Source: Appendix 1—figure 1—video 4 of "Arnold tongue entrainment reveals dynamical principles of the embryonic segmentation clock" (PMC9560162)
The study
The authors culture posterior presomitic mesoderm from E10.5 mouse tailbuds as a flattened explant ("2D-assay") on fibronectin in a microfluidic chip, give periodic pulses of the Notch signalling inhibitor DAPT, or of DMSO as control, and follow the clock's oscillations.

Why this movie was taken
It is a control, given DMSO pulses every 130 min (30 min per pulse). Left: LuVeLu, a Venus reporter of Notch signalling driven by the Lfng promoter, in greyscale. Middle: oscillation period at each pixel from wavelet analysis, colour scale 100 (purple) to 250 (yellow), in minutes. Right: oscillation phase at each pixel, scale -3 to 3 (presumably radians; both ends are dark and adjoin in the cycle; phase 0 is the reporter peak). Uniform purple or beige is background. In this assay the centre corresponds to posterior mesoderm, and segments form at the periphery. The small square at top left is not explained; it may mark pulses. One image every 10 min, projected from three planes 8 µm apart; clock in hh:mm, 00:00 to 19:50. Scale bar 150 µm.

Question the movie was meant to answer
How do reporter signal, period and phase vary across the tissue and over time without the drug?

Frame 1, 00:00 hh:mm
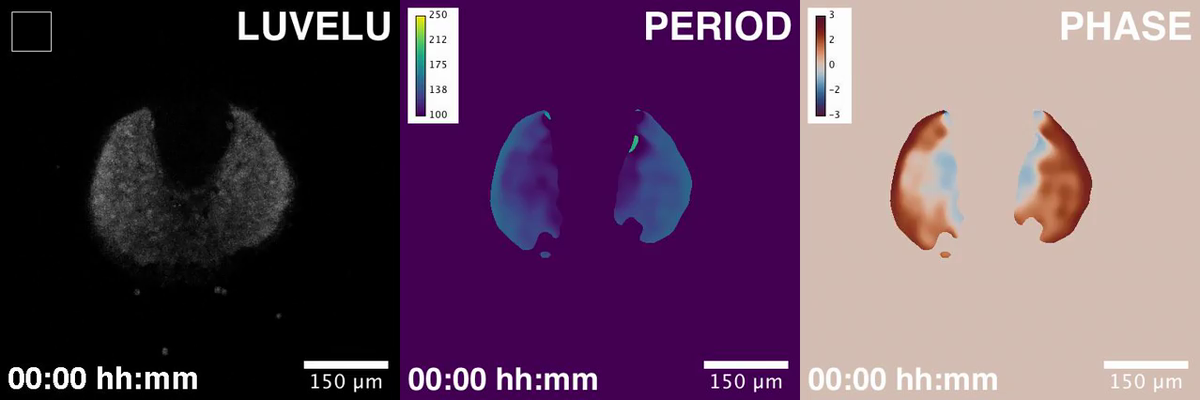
The explant is presomitic mesoderm, a sheet of cells that each run a segmentation clock. From other work, Notch activation switches on targets such as Hes7 and Lfng. The short-lived Hes7 protein then represses its own gene and Lfng, so expression rises and falls about every two to two and a half hours in mouse. Delta–Notch contacts keep neighbours in step, and cells nearing differentiation slow down, so activity sweeps as waves from posterior to anterior, here from centre to periphery. DAPT blocks the γ-secretase that releases active Notch. DMSO pulses only repeat the medium changes and vehicle, so this control asks what rhythm the tissue keeps by itself.

At the start, LuVeLu is moderate throughout two lateral lobes joined by a dimmer bridge, with no sharp stripe and no evident segment boundary. The cells are already out of step: inner cells sit close to the reporter peak, while the outer rim is about 0.3 of a cycle past it, falling toward the trough. The rim is nevertheless not dim, so brightness alone does not give phase. Period is roughly 130–150 min in the outer half of the lobes and falls to about 110–120 min at their inner edges, as the expected slowing predicts, although wavelet estimates are least reliable at the start of a recording. The bridge has almost no mapped values, probably because its signal is too weak.

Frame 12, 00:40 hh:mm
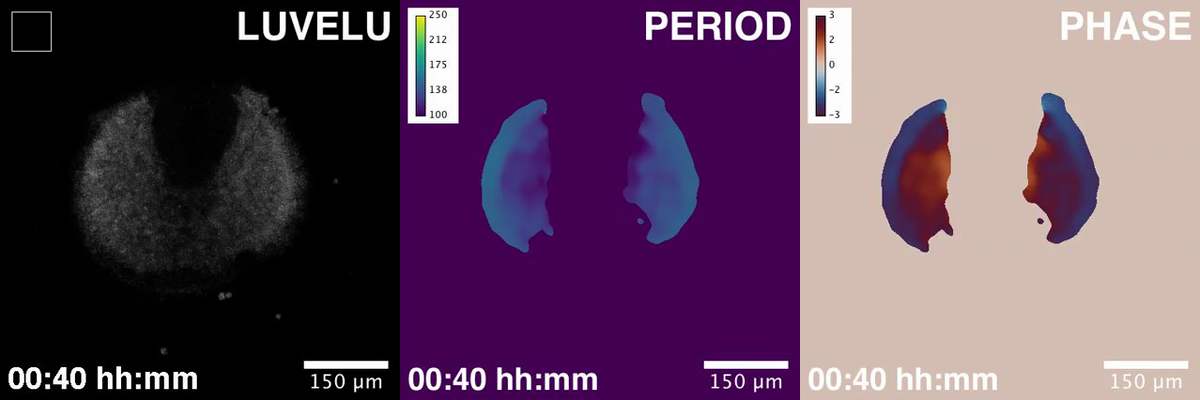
The clock advances throughout the explant, with no sign of stalling or resetting. Inner cells pass their LuVeLu peak and fall most of the way to the trough, while rim cells cross the trough and start to rise. In 40 min the rim gains roughly 0.3 of a cycle and the innermost cells nearly 0.4, close to what mapped periods of about 145 and 115 min predict. The inner cells are therefore already catching up: their lag shrinks from about 0.3 to 0.2 of a cycle. LuVeLu fits this: the inner tissue dims, while the rim is now relatively brighter, as expected if Lfng transcription is resuming there.

Because the rim leads in phase, the peak and then the trough move inward, opposite to the centre-to-periphery sweep I described as expected. LuVeLu itself supports this, but modestly: the outer lobes turned up after about 00:20–00:35, while the innermost cells are only now at their minimum. Flattening and transfer may have disturbed the starting phases, and early wavelet estimates may exaggerate the difference.

The explant also widens by about a tenth, probably by cells spreading on fibronectin.

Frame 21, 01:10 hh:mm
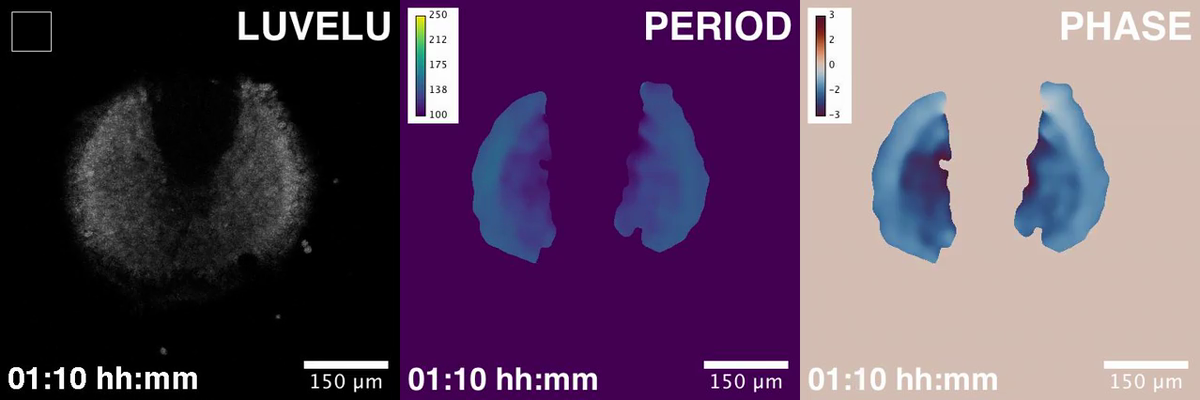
Lfng transcription is probably resuming across most of the lobes. The rim has left its trough and is climbing, with the upper tips of the lobes closest to the next peak, while the inner cells have only just left theirs. LuVeLu agrees: it brightens along the rim and outer lobes, while the inner margins stay dimmer. Falling Hes7 protein would lift repression in this order, though Hes7 is not imaged here.

Phase advances smoothly by roughly a fifth to a quarter of a cycle in 30 min, as the mapped periods of about 115–145 min predict, with no jump or stall. The trough has moved inward because the rim leads. The inner cells again gain slightly more phase than the rim, so the gap is now about 0.15 of a cycle. This fits their shorter mapped period and the catch-up already under way.

The explant keeps spreading. Oscillations become mappable in more tissue, mostly along the advancing outer edge and less at the inner margins, probably as cells spread and signal strengthens rather than because new cells join the rhythm.

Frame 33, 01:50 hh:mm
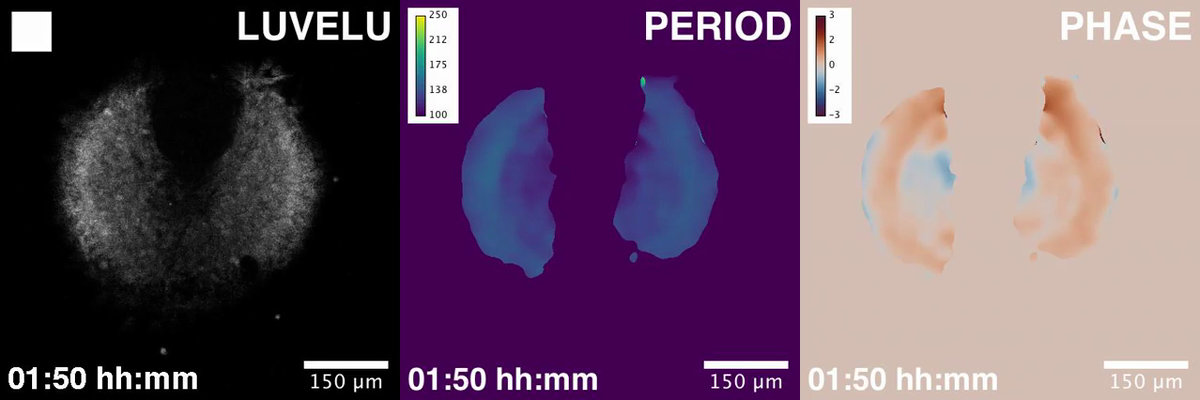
Reporter expression now peaks in much of the tissue. The upper tips of the lobes pass the peak first, followed by a broad band down the outer lobes, while the innermost cells are just reaching it. LuVeLu is accordingly strongest in the outer lobes, as expected once Lfng transcription has resumed and Venus has had time to accumulate.

The leading cells form a band just inside the rim, and the outermost edge lags slightly, most clearly in the left lobe. Slowing does not explain that lag, because the edge's mapped period is shorter than the band's, about 130 against 140 min; cells spreading onto bare substrate probably bias the phase there. In LuVeLu itself the peak falls within about 10 min across most of each lobe, so the lobes are close to synchronous.

Inner cells gain more than a third of a cycle in 40 min, against about a quarter in the leading band, so their lag roughly halves, to less than a tenth of a cycle. Their mapped period, still near 120 min, lets them keep closing in.

The square filled at 01:40, probably marking a DMSO pulse. Phase advances smoothly across its onset, with no immediate reset, although a delayed effect cannot yet be excluded.

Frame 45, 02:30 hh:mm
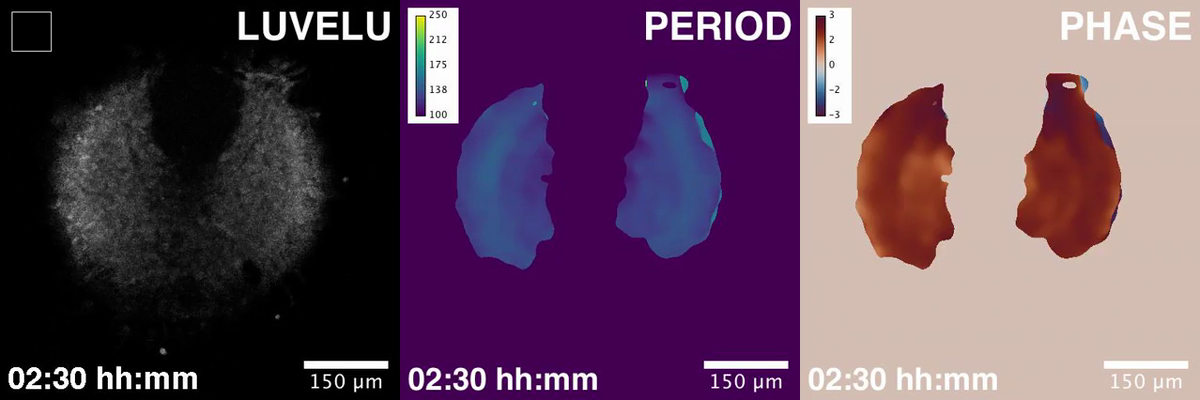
Lfng-driven expression is now falling through both lobes, and almost in step: the innermost cells have passed their reporter peak and lie within about 0.05 of a cycle of the outer band, while the upper tips, again leading, are reaching the next trough. LuVeLu dims in the outer lobes and becomes more even, as expected when Hes7 shuts transcription off and unstable Venus decays (neither step is imaged).

Most tissue gains a little over a quarter of a cycle, and the inner cells about a third, consistent with mapped periods of roughly 120–140 min. The phase gap that opened the recording has therefore nearly closed. The inner cells' shorter period accounts for nearly all of this, so no extra pull from Notch coupling needs to be invoked, though it is not excluded.

The square emptied by 02:20, fitting a roughly 30 min pulse. Phase moves smoothly through its end, although wavelet smoothing could hide a small shift.

A thin strip along the right lobe's outer edge has a much longer mapped period and a different phase. Its cells may be slowing toward differentiation, but weak edge signal could also produce this.

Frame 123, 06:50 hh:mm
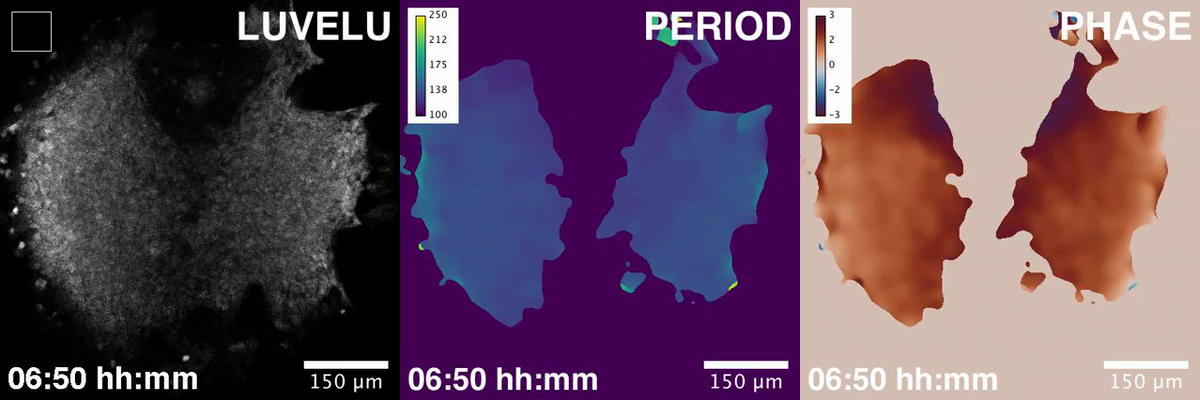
The cells have now set up the expected wave, with inner cells leading and the outer rim lagging. The reversal came early: inner cells drew level with the outer lobes at about 03:00–03:20 and have led since. After about two more cycles, the inner margins approach the trough while much of the outer lobes is less advanced. At the 06:10 peak, the inner tissue had passed its maximum while the rim was still climbing, and LuVeLu itself peaks some 15 min earlier at the inner edges than in the outer lobes, so the peak now sweeps outward. This confirms the predicted catch-up. The rim's mapped period has lengthened to roughly 140–155 min against about 130–140 min elsewhere, and slowing before differentiation probably keeps it behind and still bright in LuVeLu. The upper inner margins lead even more than before, by about a fifth of a cycle.

The bulk returns to nearly the same phase after 130 min, so successive DMSO pulses begin near its peak, but it slips back about 5 min each time. A natural period near 135 min would give exactly that, although this movie alone cannot rule out weak entrainment.

The explant has spread considerably. Smooth, fixed dark gaps indent its right edge. They are probably pillars of the chip, like those labelled in a companion movie, and not segment boundaries; no clear boundary is visible.

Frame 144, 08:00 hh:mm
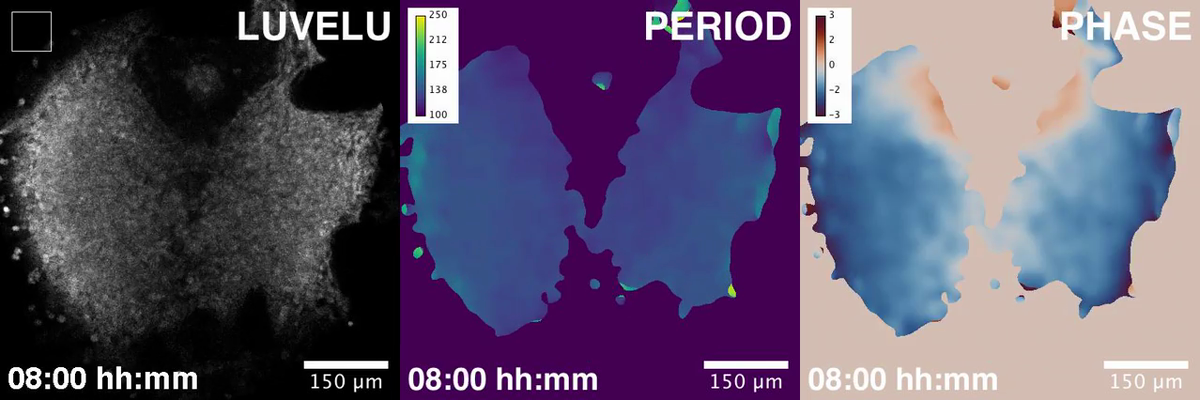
Most cells have passed their trough and are turning Lfng transcription back on, so LuVeLu brightens again through both lobes. The trough travelled as a wave: it left the upper inner margins near 06:50, crossed the bulk around 07:20 and much of the rim around 07:30, and only pockets of the outermost edge are still near it. The upper inner margins are already just past their next peak, about 0.4–0.5 of a cycle ahead of the rims. The outward sweep is therefore well established, and the slower rim is falling further behind the inner cells, by about a quarter of a cycle now against about 0.15 an hour ago.

The bulk gained about half a cycle in 70 min, matching its mapped period of roughly 130–145 min. The mapped lobes have just joined across the lower bridge with continuous phase, which suggests one connected oscillating field, though the link is thin and may depend on signal strength.

A pulse at 08:10, as the schedule predicts, would find the bulk some 15–20 min before its peak, again slightly earlier in the cycle than the last pulse did. That steady slip tentatively favours free running over entrainment.

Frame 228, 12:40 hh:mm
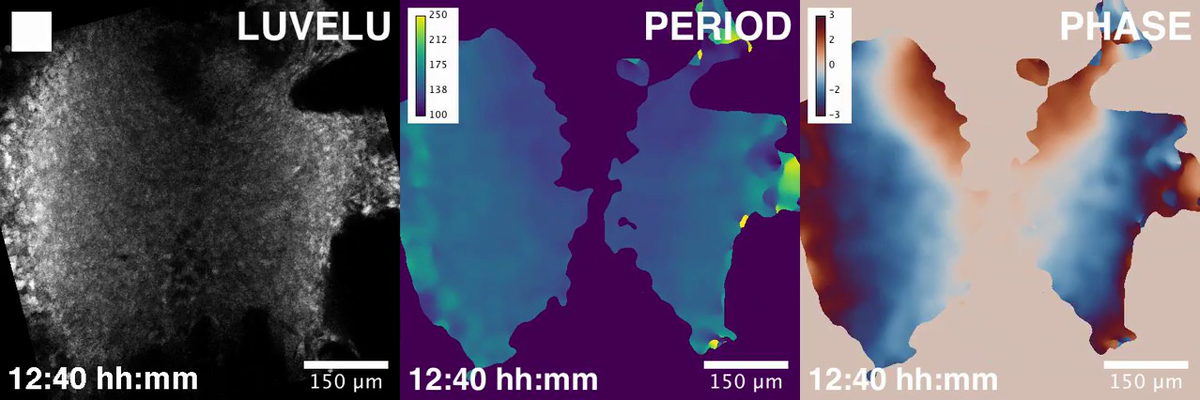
The clock keeps running and the phase gradient has steepened, because inner cells hold a cycle of about 130 min while outer cells take longer. About two cycles later, the upper inner margins are again past their peak and most of the bulk is climbing, but the left rim is still falling toward the trough of the previous cycle. The lag from upper inner margin to rim has grown from roughly half a cycle to about 0.8 in the left lobe and 0.9 or more in the right, so successive waves now coexist in one lobe. The last peak crossed the bulk around 10:40–10:50, the right rim near 11:10 and the left rim only around 11:30.

Compared at 130 min steps, the inner margins barely shift, while the bulk falls slightly behind and the rim further. These delays match mapped periods of about 140–150 and 150–180 min, and strengthen the case against DMSO pulses entraining the whole tissue.

LuVeLu was brightest in the rim at its peak, probably reflecting the stronger Lfng expression known in anterior presomitic mesoderm. The longest periods, above 200 min, sit in a right-edge patch of cells that has pushed out between two fixed dark gaps, probably chip pillars, so they may not represent the tissue's own gradient. No clear segment boundary is visible.

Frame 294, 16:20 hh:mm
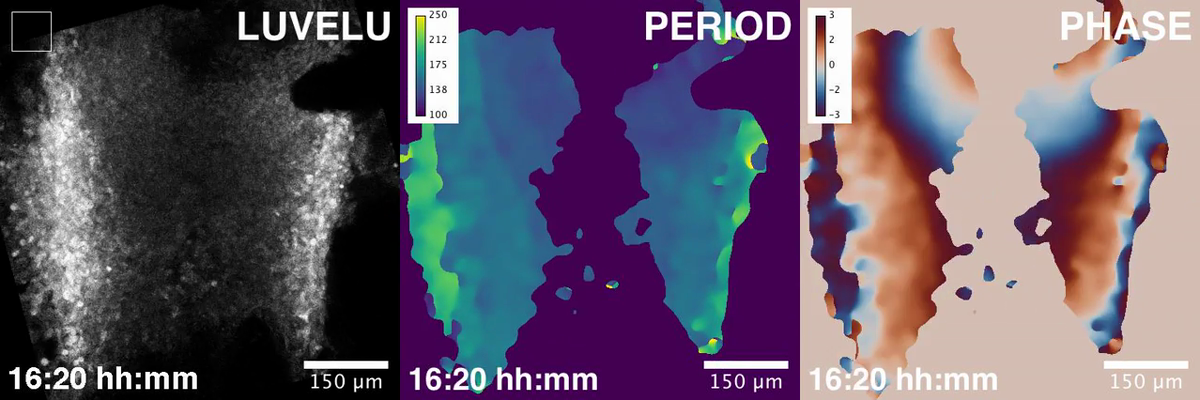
The outer cells run ever later while the inner cells keep time, so Notch activity now resolves into a bright LuVeLu stripe along each flank. The outermost cells gave their strongest pulse near 13:40–13:50 and have dimmed since; the cells just inside them are at or just past a peak of similar brightness, so the stripe has moved inward. This resembles Lfng waves in anterior presomitic mesoderm, where in zebrafish, cells slow and usually brighten before they arrest (PMC11643631). Mapped period is still about 130–135 min at the upper inner margins and 140–160 min in the bulk. It now exceeds 190 min in strips along both rims. However, LuVeLu pulses of the outermost cells were only about 150–160 min apart, and their signal is still falling when the next is due. These strips therefore probably mark cells leaving the rhythm rather than a true 190 min cycle.

The peak that left the upper inner margins near 14:20 reaches the stripes only now, as the next one is about to start. Beyond the stripes, the outermost cells are in an earlier trough, so phase spans about one and a half cycles in the left lobe and one and a quarter in the right. Parts of the outer edge dim and lose mapped oscillation, probably as cells approach differentiation, though no segment boundary is clear.

The 14:40 pulse found most of the bulk between trough and early rise, not near its peak as earlier, further supporting free running.

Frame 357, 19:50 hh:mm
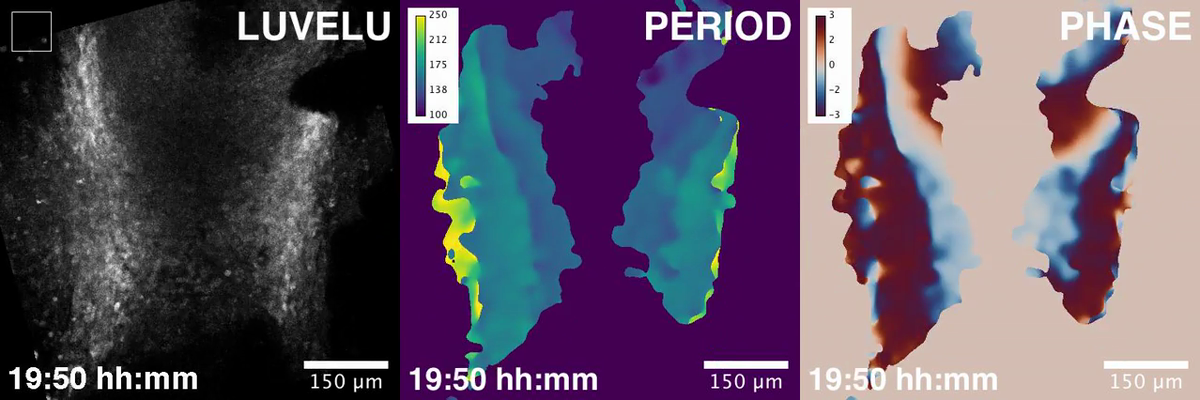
The oscillating zone is now closing in on the centre: inner cells keep cycling while the outermost cells drop out of the rhythm. Upper inner margins returned to the same phase after about 140 min and are falling toward another trough; lower inner cells took about 150 min and are nearing their next peak. The inner parts of the flanks peaked around 17:50–18:20 and now sit in the trough, so the outward sweep persists. Cells that peaked at about 15:40–16:20 have dimmed with no clear further LuVeLu pulse.

Since 16:20, mapped oscillation has retreated by roughly 60 µm along the left flank and 25–30 µm along the right. The LuVeLu stripes have dimmed and shifted inward by about 45–60 µm. The cells beneath them stay nearly still or drift slightly outward, so activity is retreating through the tissue rather than being carried with it. This suggests a differentiation front moving inward; in similar explants the periphery turns on Mesp2 and forms segments while the central region shrinks (PMC8048467). Here no segment boundary is clear. The remaining left rim has mapped periods above 225 min with out-of-step patches, but no repeated pulses support that value. The stripes stay visible near their trough, probably because reporter baseline is higher there.

Between the ends of successive pulses, 17:20 and 19:30, the bulk slipped behind again. Without DAPT, the tissue therefore sustains its own graded rhythm, with no sign of tissue-wide entrainment to the pulses.

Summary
Presomitic mesoderm cells each run a clock in which, from other work, Notch drives Hes7 and Lfng and Hes7 then represses both. Here LuVeLu rises and falls throughout the experiment without DAPT. At 00:00–01:50, outer lobe cells lead inner ones, by about 0.3 of a mapped cycle at first, opposite to the expected sweep. Inner cells have shorter periods, nearly close the gap by 02:30 and overtake at about 03:00–03:20, so by 06:10–06:50 waves clearly run outward. By 12:40 the lag from upper inner margin to rim is about 0.8–0.9 of a cycle. By 16:20 phase spans about one and a half cycles in the left lobe and one and a quarter in the right, with activity concentrated in a bright stripe along each flank.

Along a fixed line at the left flank, Lfng-reporter pulses fall near 06:10, 08:40, 11:00 and 13:40, and none clearly follows. Further in, pulses continue: successive groups of cells give their last clear pulse at about 13:30–13:50, 15:40–16:20 and 17:40–18:20. By 19:50 rhythmic tissue has retreated inward, although the cells themselves have not moved inward. A differentiation front advancing toward the centre is the likeliest explanation, though no segment boundary is clear.

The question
The movie answers clearly for pattern over time. Without drug, the clock persists, and its period rises from centre to periphery and with time. Most tissue starts at about 115–150 min (00:00, 01:10). By 16:20–19:50, upper inner margins still hold about 130–140 min and the bulk has lengthened to about 140–165 min. Mapped rim values exceed 190, then 225 min, but there LuVeLu pulses were only about 150–160 min apart before they stopped, so these values probably mark the end of oscillation. Phase begins with inner cells behind, reverses at about 03:00, then steepens (12:40, 16:20). Reporter signal evolves from diffuse to flank stripes.

It answers only partly for the centre and far rim, where mapped values are missing or unreliable. Chip pillars probably indent the right edge, and the left rim leaves the field late. Each pulse meets the bulk earlier in its cycle, by about 5 min per pulse at first and 15–30 min after 12:30, which argues against tissue-wide entrainment. A companion explant given DAPT at the same interval slips less late on, about 5–10 min per pulse. An unpulsed explant would be needed to exclude subtle DMSO effects.

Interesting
1. The phase gradient starts inverted and reverses within about three hours. The same happens, at nearly the same time, in a companion DMSO control and initially in a DAPT-pulsed explant, so it belongs to the preparation or the analysis, not to this sample. LuVeLu itself shows only a 10–20 min inversion, so wavelet estimates at the start probably exaggerate it. I am confident of the reversal, less of the cause. Compare phases in intact tailbuds with explants imaged immediately, and repeat with signal-padded wavelet analysis.

2. On both flanks, cells followed in place give their strongest Lfng pulse last, then fade, and this last pulse moves inward in steps of about two to two and a half hours. Cells may leave the clock after a final strong pulse rather than by gradual damping. Confidence is fairly good for groups of cells, untested for single cells. In a companion control, Mesp2-GFP appears along both flanks from about 10–11 h and broadens inward, which fits in time and place. Track single cells with a nuclear marker, alongside a Mesp2 reporter to time segmental commitment.

3. Upper inner margins in both lobes stay ahead of lower inner tissue, by about a fifth of a cycle at 08:00 and nearly half by 17:00, and remain faster at 19:50. The explant's posterior identity may therefore not be radially symmetric. I am confident of the pattern, not the cause. Map Wnt and FGF signalling or Tbx6 in fixed explants, and test whether the asymmetry follows explant orientation or the chip's flow direction.

